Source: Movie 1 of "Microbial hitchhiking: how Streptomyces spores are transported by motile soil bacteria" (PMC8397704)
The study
The authors mix spores of the nonmotile soil bacterium Streptomyces coelicolor with the flagellated, motile soil bacterium Bacillus subtilis, and use plate assays, light microscopy and electron microscopy to ask whether and how the two interact.

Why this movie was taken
It is part of the live fluorescence microscopy of mixed samples. Spores were stained with the fluorescent styryl dye FM2-10 (green), rinsed, mixed with unlabelled B. subtilis in liquid LB, incubated about 5 min at ambient temperature, and placed between a glass slide and coverslip. Imaging used a GFP filter. The strain is probably undomesticated wild type NCIB3610, but it is not stated for this movie. The file shows six panels (two columns, three rows) separated by white lines, probably separate examples; there are no labels. No clock or scale bar is visible, and frame interval and playback speed are not given. Many frames are repeats, so panels may hold or loop.

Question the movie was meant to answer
When labelled spores and motile bacteria are mixed, how do the two behave relative to each other over time?

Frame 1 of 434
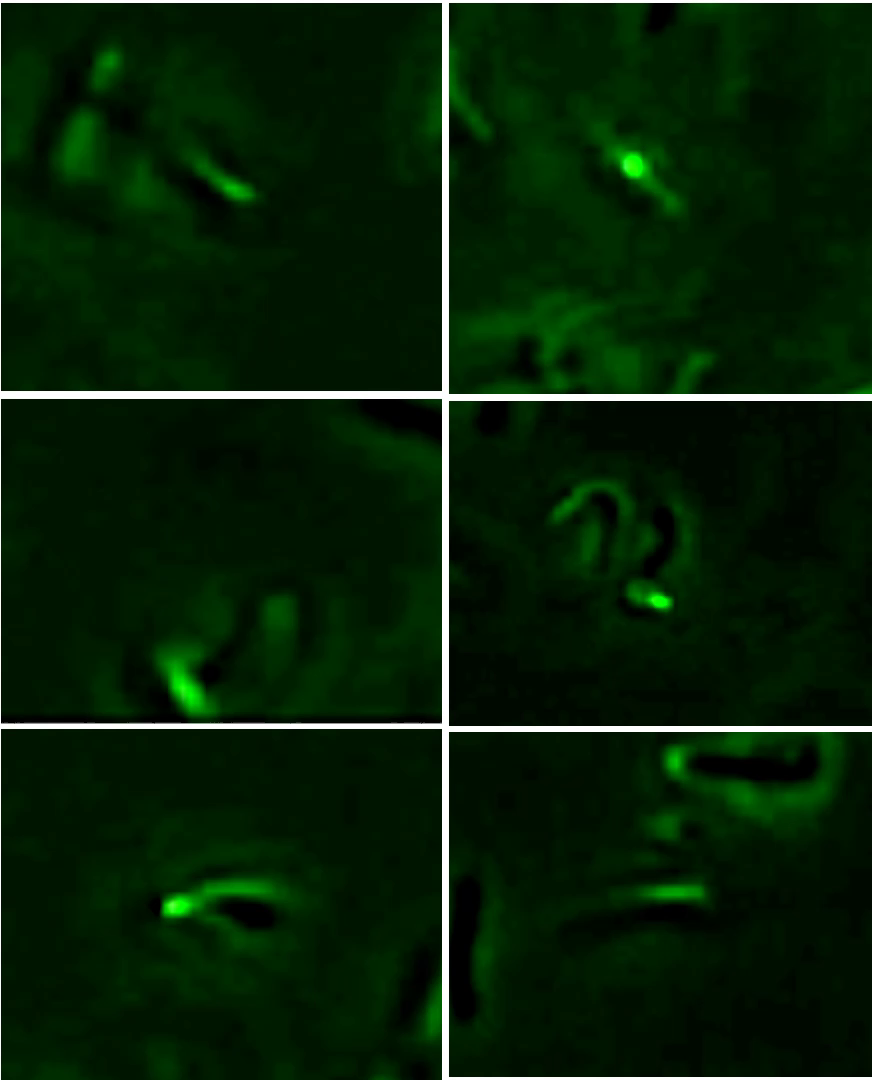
The system pairs a cell that cannot move with one that can. *Streptomyces coelicolor* spores are dormant, roughly micrometre-sized cells; in other work, their coat has been shown to be a water-repellent layer of chaplin and rodlin proteins. On its own, a spore in liquid can only drift, sink or jiggle by Brownian motion. *Bacillus subtilis* is a rod a few micrometres long, with many flagella along its sides that bundle behind it and push it forward, typically at tens of micrometres per second. The experiment asks whether the rods ignore, bump or carry the spores. A carried spore should follow the rod's path and turns, whereas an unattached one should be left behind.

At this moment, several stained spores probably already lie against rods. In the lower-left panel, a compact, FM2-10-bright body sits at the tip of a fainter, elongated cell, and in the upper-right panel a round bright body overlies a rod-like streak. The rods were not labelled, so their faint outlines may come from scattered light or from dye leaving the spores. Some elongated bright shapes could be spores blurred by motion, or spore and rod together. One frame cannot separate attachment from chance overlap; shared movement would.

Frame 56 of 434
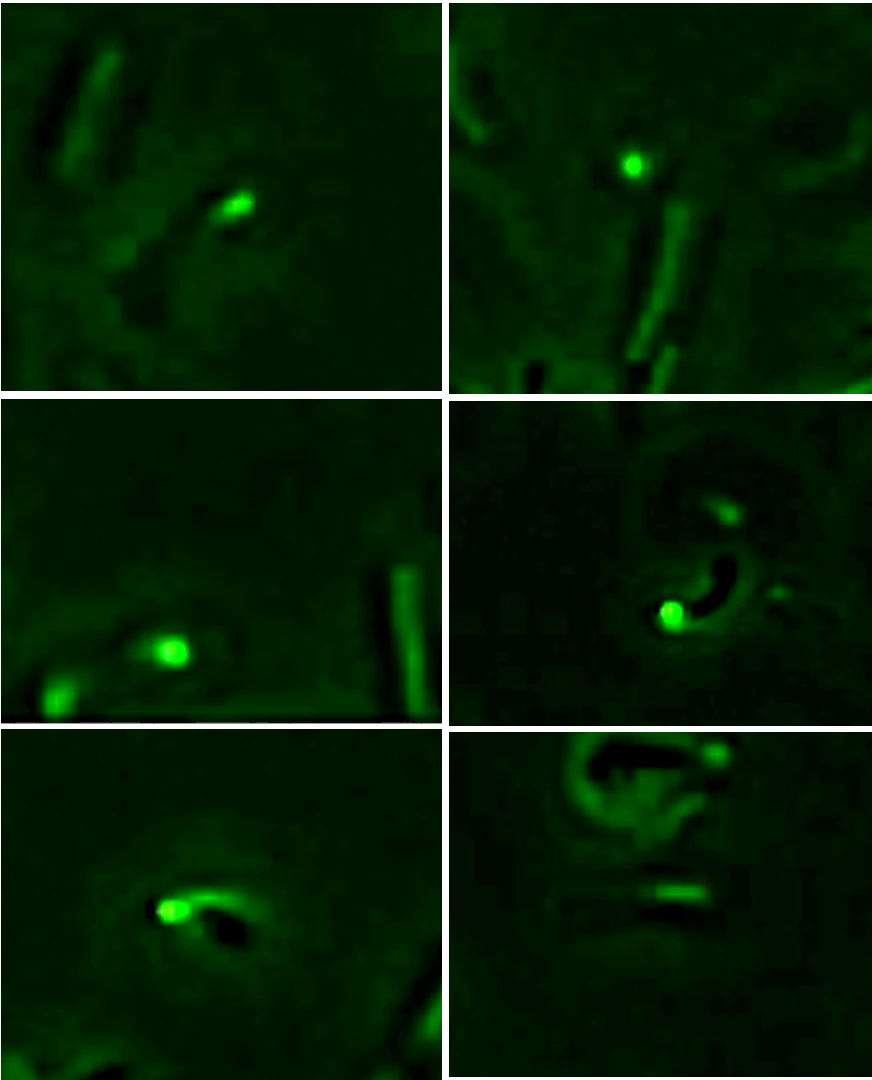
The rods are now doing mechanical work against fixed points, and one of them probably links two spores. In the middle-left panel two FM2-10-bright bodies come into focus with a faint cell body between them. One swings about 165 degrees counterclockwise around the other, yet their spacing changes by only a few per cent. Two drifting spores would not hold that distance, so one rod probably carries a spore at one end while the other end is pinned, perhaps to glass.

In the upper-left panel a rod held by one end sweeps about three-quarters of a turn clockwise. Its bright end is not a motionless pivot: it circles an unseen point about two-thirds of a spore's width away, so a bright pole stuck to glass could explain it as well as a spore. The motor is probably flagellar, either bundle thrust turned into rotation by the anchor or one stuck flagellum turning the body, as in tethering assays (PMC10381017). Brownian turning is less likely, because each sweep keeps one direction.

The upper-right overlap I suggested earlier was probably chance: the rod's near pole stays at one spot beside the spore while the body swings off it, and the spore stays put. The middle-right and lower-left rods keep their tips on bright bodies. None is carried far yet.

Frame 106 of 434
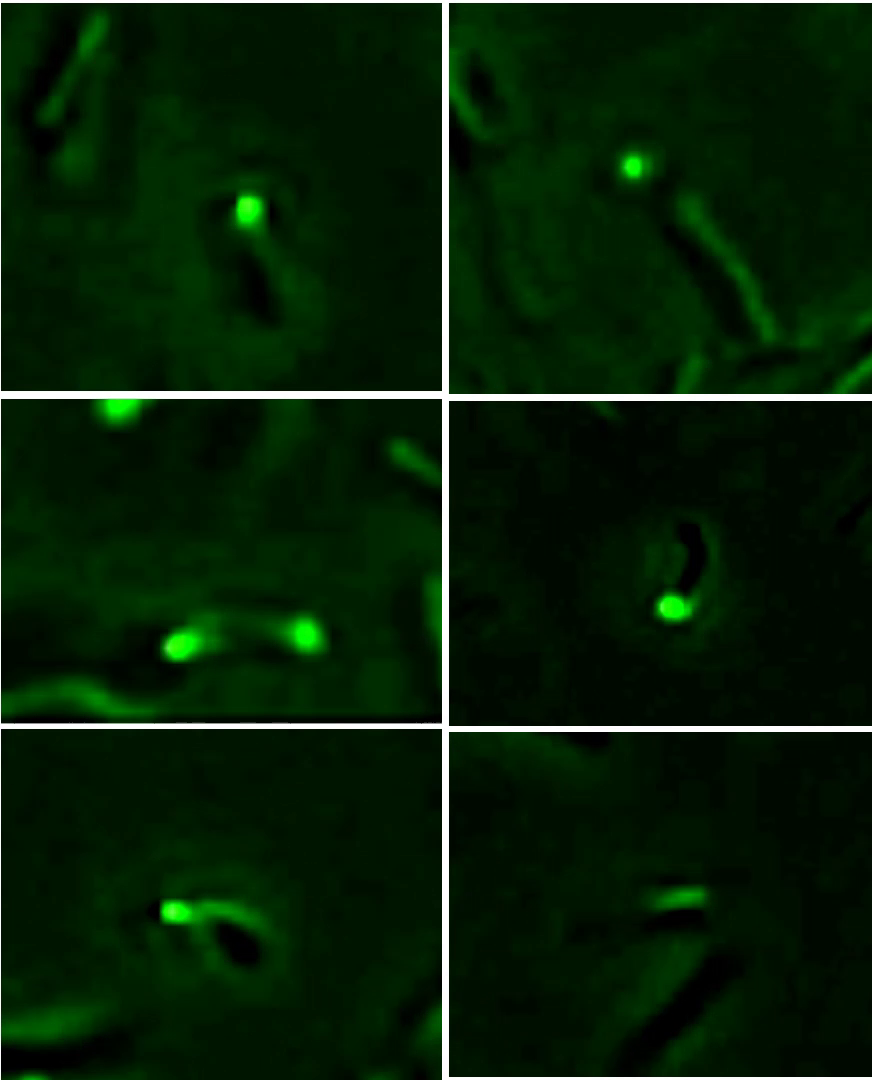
The rods keep levering around their anchors, and the anchors survive repeated strain. The upper-left rod sweeps another three-quarters turn clockwise, its bright end again circling the same hidden point, so a steady flagellar drive remains the best explanation.

The middle-left rod turns counterclockwise by about half a turn. The carried spore passes out of view below the pivot spore, then reappears on the other side at the same distance, with a faint cell body bridging the two. This rod probably holds one spore at each pole, one acting as the pivot while the other is carried through an arc.

The lower-left rod briefly shortens to a pair of bright spots and then lengthens again, probably because it tips toward end-on, so its joint bends out of the plane without breaking. The middle-right rod stays joined and only tilts, while the lower-right rod rocks through a wide angle around one end and lies near its starting orientation.

The upper-right rod's near pole again keeps the same spot, a short gap from the spore, while its far end swings. Adhesion to glass explains this most simply, although an invisible flagellar tether to the spore could do the same.

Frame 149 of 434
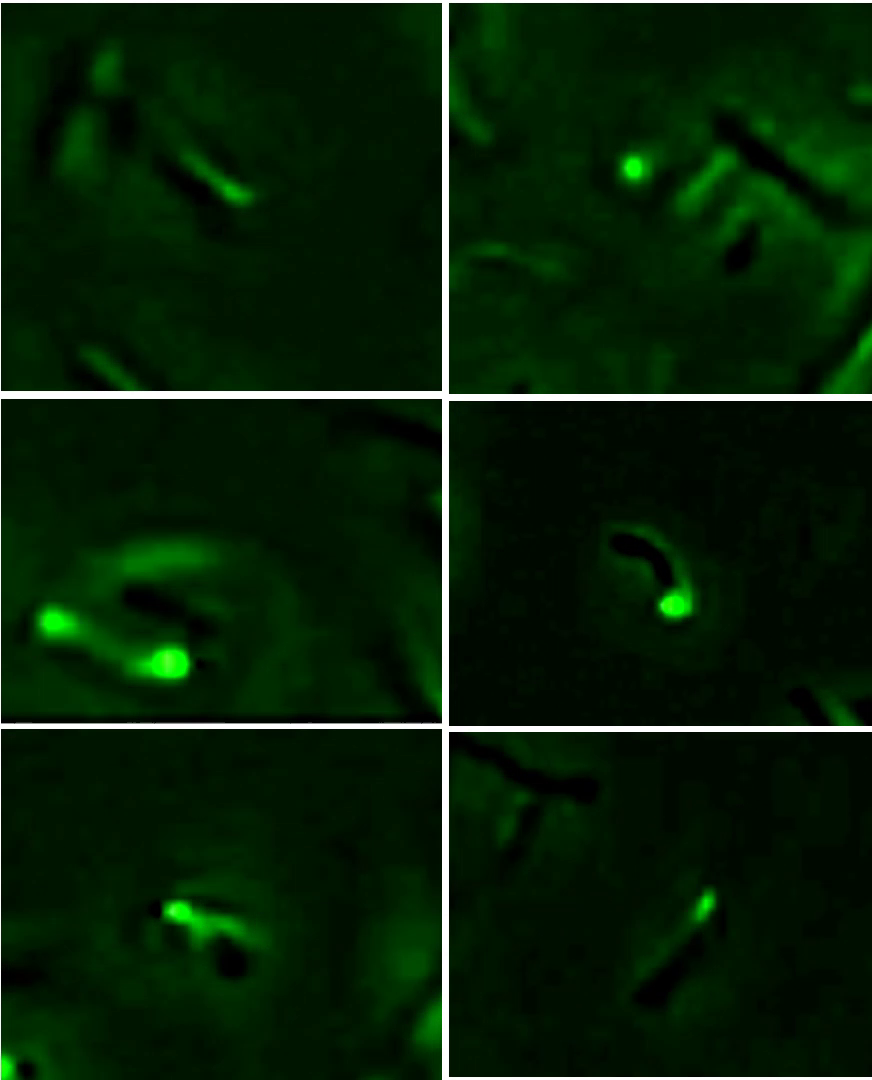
The rods go on converting thrust into rotation at the spore contact, and the middle-left cell now shows that one rod can carry a spore while pinned by another. Its distal FM2-10-bright spore swings about 150 degrees counterclockwise, fast at first and then slower, at a nearly constant distance from the pivot spore. Two independently drifting spores would not hold that spacing, so the cell body probably links them. The carried spore blurs mid-swing, perhaps because that end lifts off the glass.

The upper-left rod sweeps a further third of a turn clockwise, its earlier direction. The middle-right rod, visibly bent, turns slowly counterclockwise by about 55 degrees. The lower-right rod swings from sideways to nearly downward, then partly back; a neighbouring rod departs without dislodging it. The lower-left pair barely changes.

The upper-right rod swings about 90 degrees, but its near pole stays on one side of the spore instead of orbiting it, favouring adhesion to glass over the tether I proposed.

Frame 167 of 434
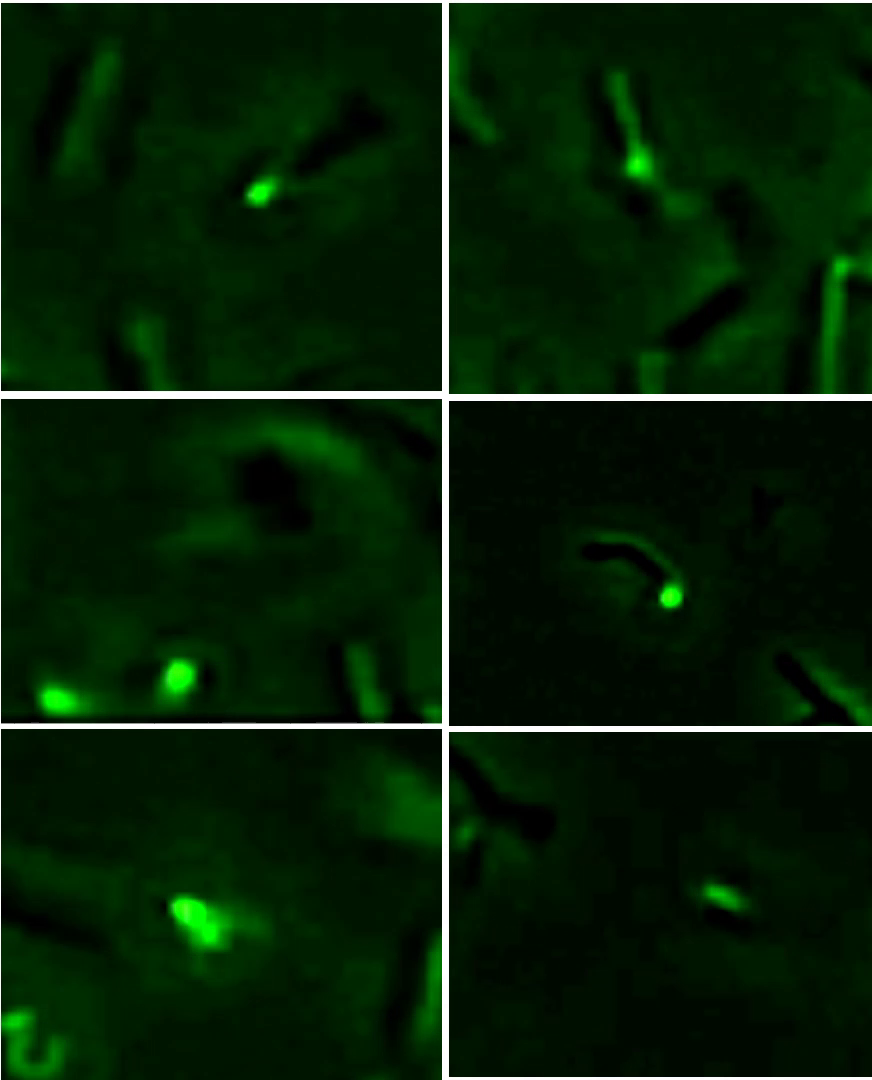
The rods keep turning around their anchors, each in its earlier direction or holding. The upper-left rod sweeps about another 105 degrees clockwise, and its bright end travels with it from one side of the hidden anchor to the other, by more than a spore's width. In the middle-left panel the carried spore advances only about 30 degrees counterclockwise, but its spacing from the pivot spore is preserved, supporting a shared cell body even though that body is now barely visible. The bent middle-right rod turns roughly 20 degrees counterclockwise.

The lower-right rod swings downward and onward counterclockwise, then its body nearly disappears while its bright end remains; it has probably tipped out of the focal plane. The lower-left rod also looks shortened, probably by tilting, so these joints may flex in three dimensions.

The upper-right rod now lies against or over the spore. A faint spot remains where its lower pole was, so it probably swept across while held to glass; the unmoved spore gives no proof of attachment.

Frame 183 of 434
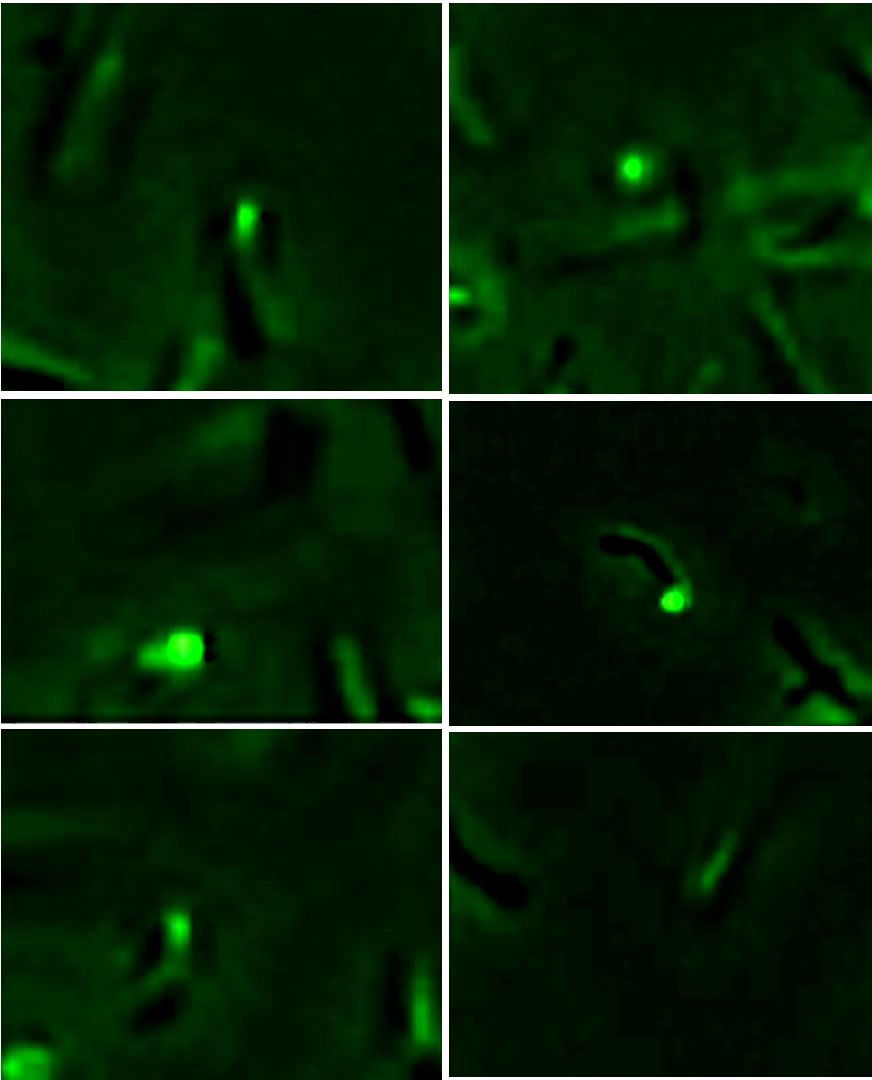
The rods keep turning around their anchors. The upper-left rod sweeps about another 120 degrees clockwise, its bright end circling the hidden anchor with it, which fits a pole fixed near its tip whether or not a spore sits there. The lower-left rod, held close to one angle before, now swings downward around its bright end, so this contact flexes too.

The upper-right rod leaves the spore it lay across, swinging about 80 degrees counterclockwise around its own lower pole while the spore stays put. That supports the rod's pole sticking to glass and chance overlap with the spore.

In the middle-left panel the two-spore link becomes less certain. The carried spore fades toward the panel edge, then a bright lobe appears against the pivot spore. It may have tilted or left the crop, but constant spacing can no longer be confirmed.

The lower-right body lengthens again, now pointing away at a new angle, fitting a rod tipping back into focus. The bent middle-right rod turns back slightly, clockwise, so its rotation is not strictly one-way.

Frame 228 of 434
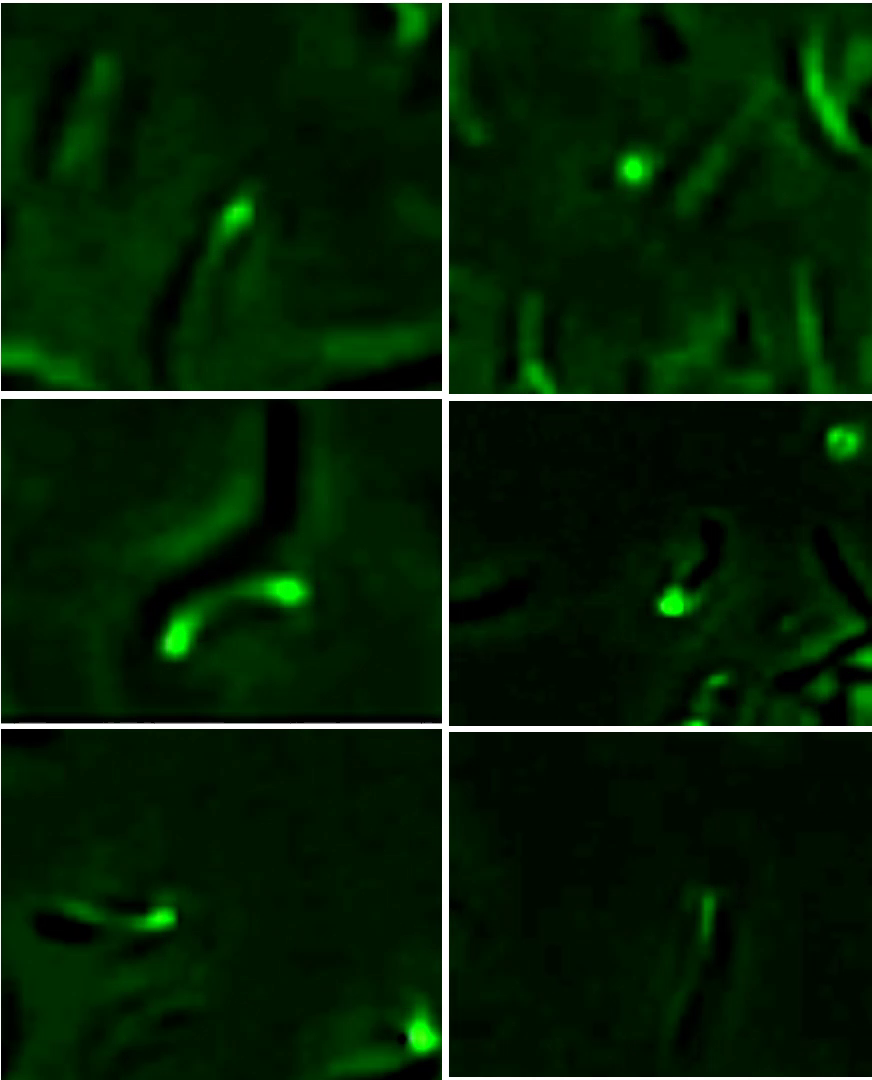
The rods are still levering around fixed points, and the two-spore link I doubted now looks real. In the middle-left panel the carried spore comes back into view and swings about 45 degrees counterclockwise at a constant distance from the pivot spore, fastest at first. By the end a curved cell body visibly bridges the two, so the earlier fading was probably a tilt out of focus.

The lower-right rod sweeps more than half a turn counterclockwise around its bright end, foreshortening on the way. The upper-left rod continues clockwise but covers only about 30 degrees. The lower-left rod swings about 70 degrees clockwise, still joined to its spore. The bent middle-right rod now turns about 75 degrees clockwise, a sustained reversal, probably because its flagellar motors switched direction.

The upper-right rod turns over half a turn counterclockwise around its own pole, beside an unmoved spore. It was probably stuck to glass, so rotation alone cannot prove spore attachment; the shared, constant-distance movement in the middle-left panel is stronger evidence.

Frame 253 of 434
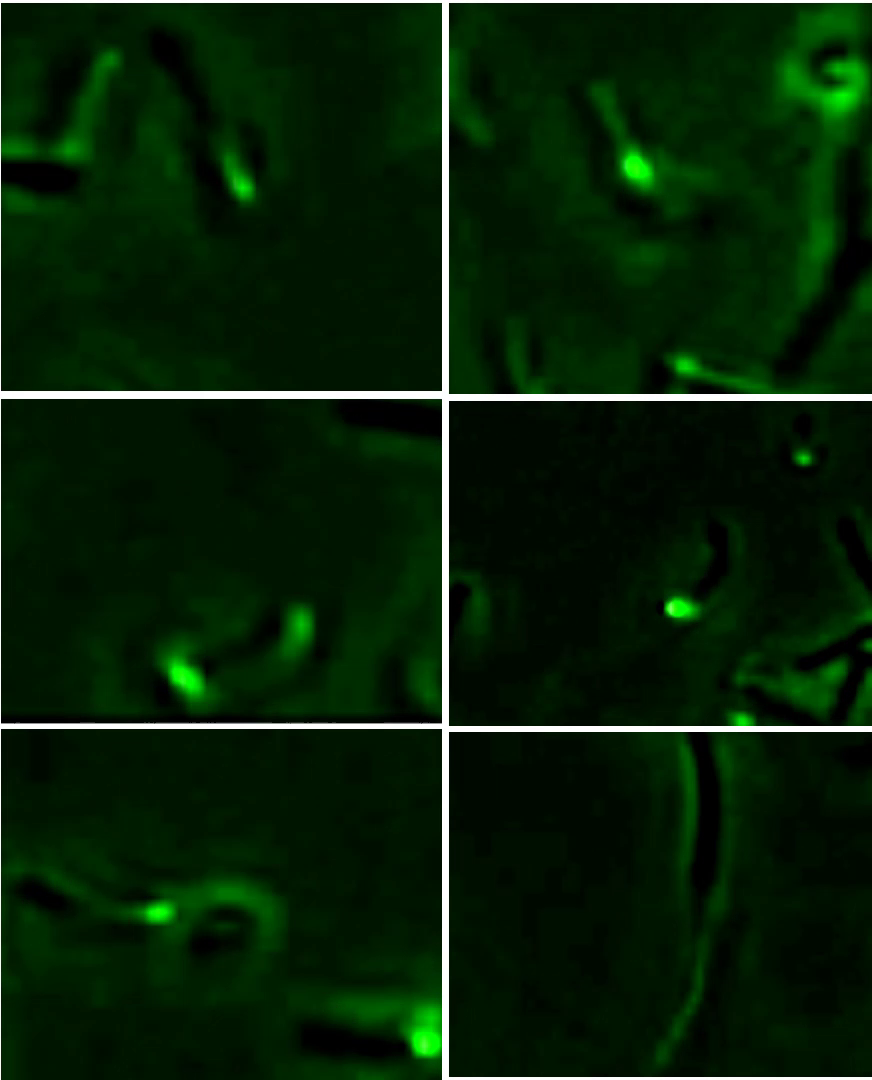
The rods keep pivoting while two examples reach the end of their recorded run. Before the cut, the middle-left rod swings its carried spore about 25 degrees further counterclockwise at the same distance from the pivot spore, with the curved cell body visible between them, and the upper-left rod turns about 35 degrees further clockwise. Both panels then restart from their opening pictures, so the sudden change of angle is not a reversal or a burst of speed.

The middle-right rod pauses at one angle with its bright pole intact. A compact bright body appears nearby against the end of a dark rod, possibly another rod bearing a spore, but too briefly to test by shared movement. The lower-left rod only tilts while a curled neighbour reaches its bright end, too briefly to show binding.

The upper-right rod swings about 70 degrees counterclockwise and lies across the spore again, its far pole still stuck beyond, so this is likely overlap. In the lower-right panel the rod's bright end fades as another rod lines up behind; defocus and loss of any spore there cannot be separated.

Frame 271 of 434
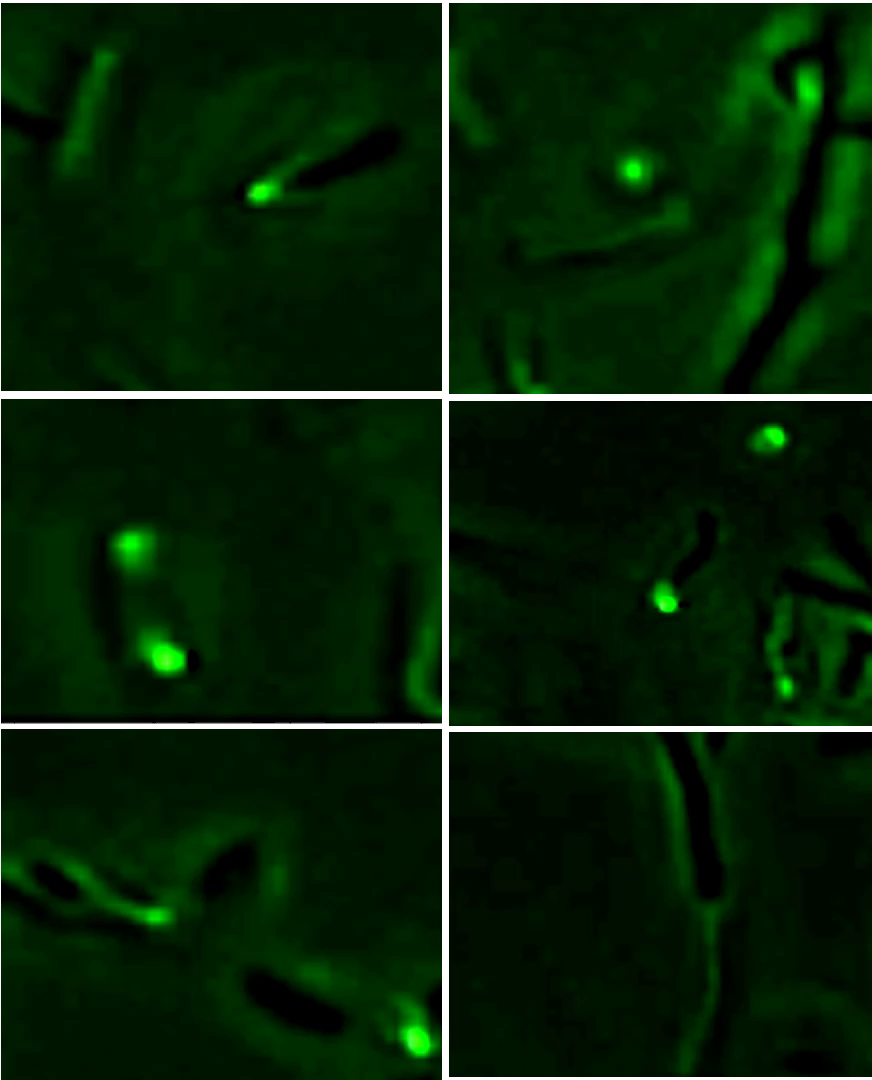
The contacts that are still being newly recorded now separate lasting from passing ones. The middle-right rod and its bright body shift together by nearly a spore's width without parting, so the pair probably moves as one unit on an anchor with some give. In the upper-right panel the rod swings about 75 degrees counterclockwise off the spore around its own stuck pole, leaving the spore in place, which again points to overlap.

In the lower-left panel the curled neighbour uncoils and leaves without taking the bright body, while the resident rod stays joined. Nearby, another rod backs away from a bright spore at its pole, so that contact was probably weak or incidental. In the lower-right panel a second rod stays lined up end to end with the resident one, and the bright end has not reappeared; loss and defocus remain unresolved.

The upper-left and middle-left panels repeat their opening sequence, so their turns here add no new evidence for attachment.

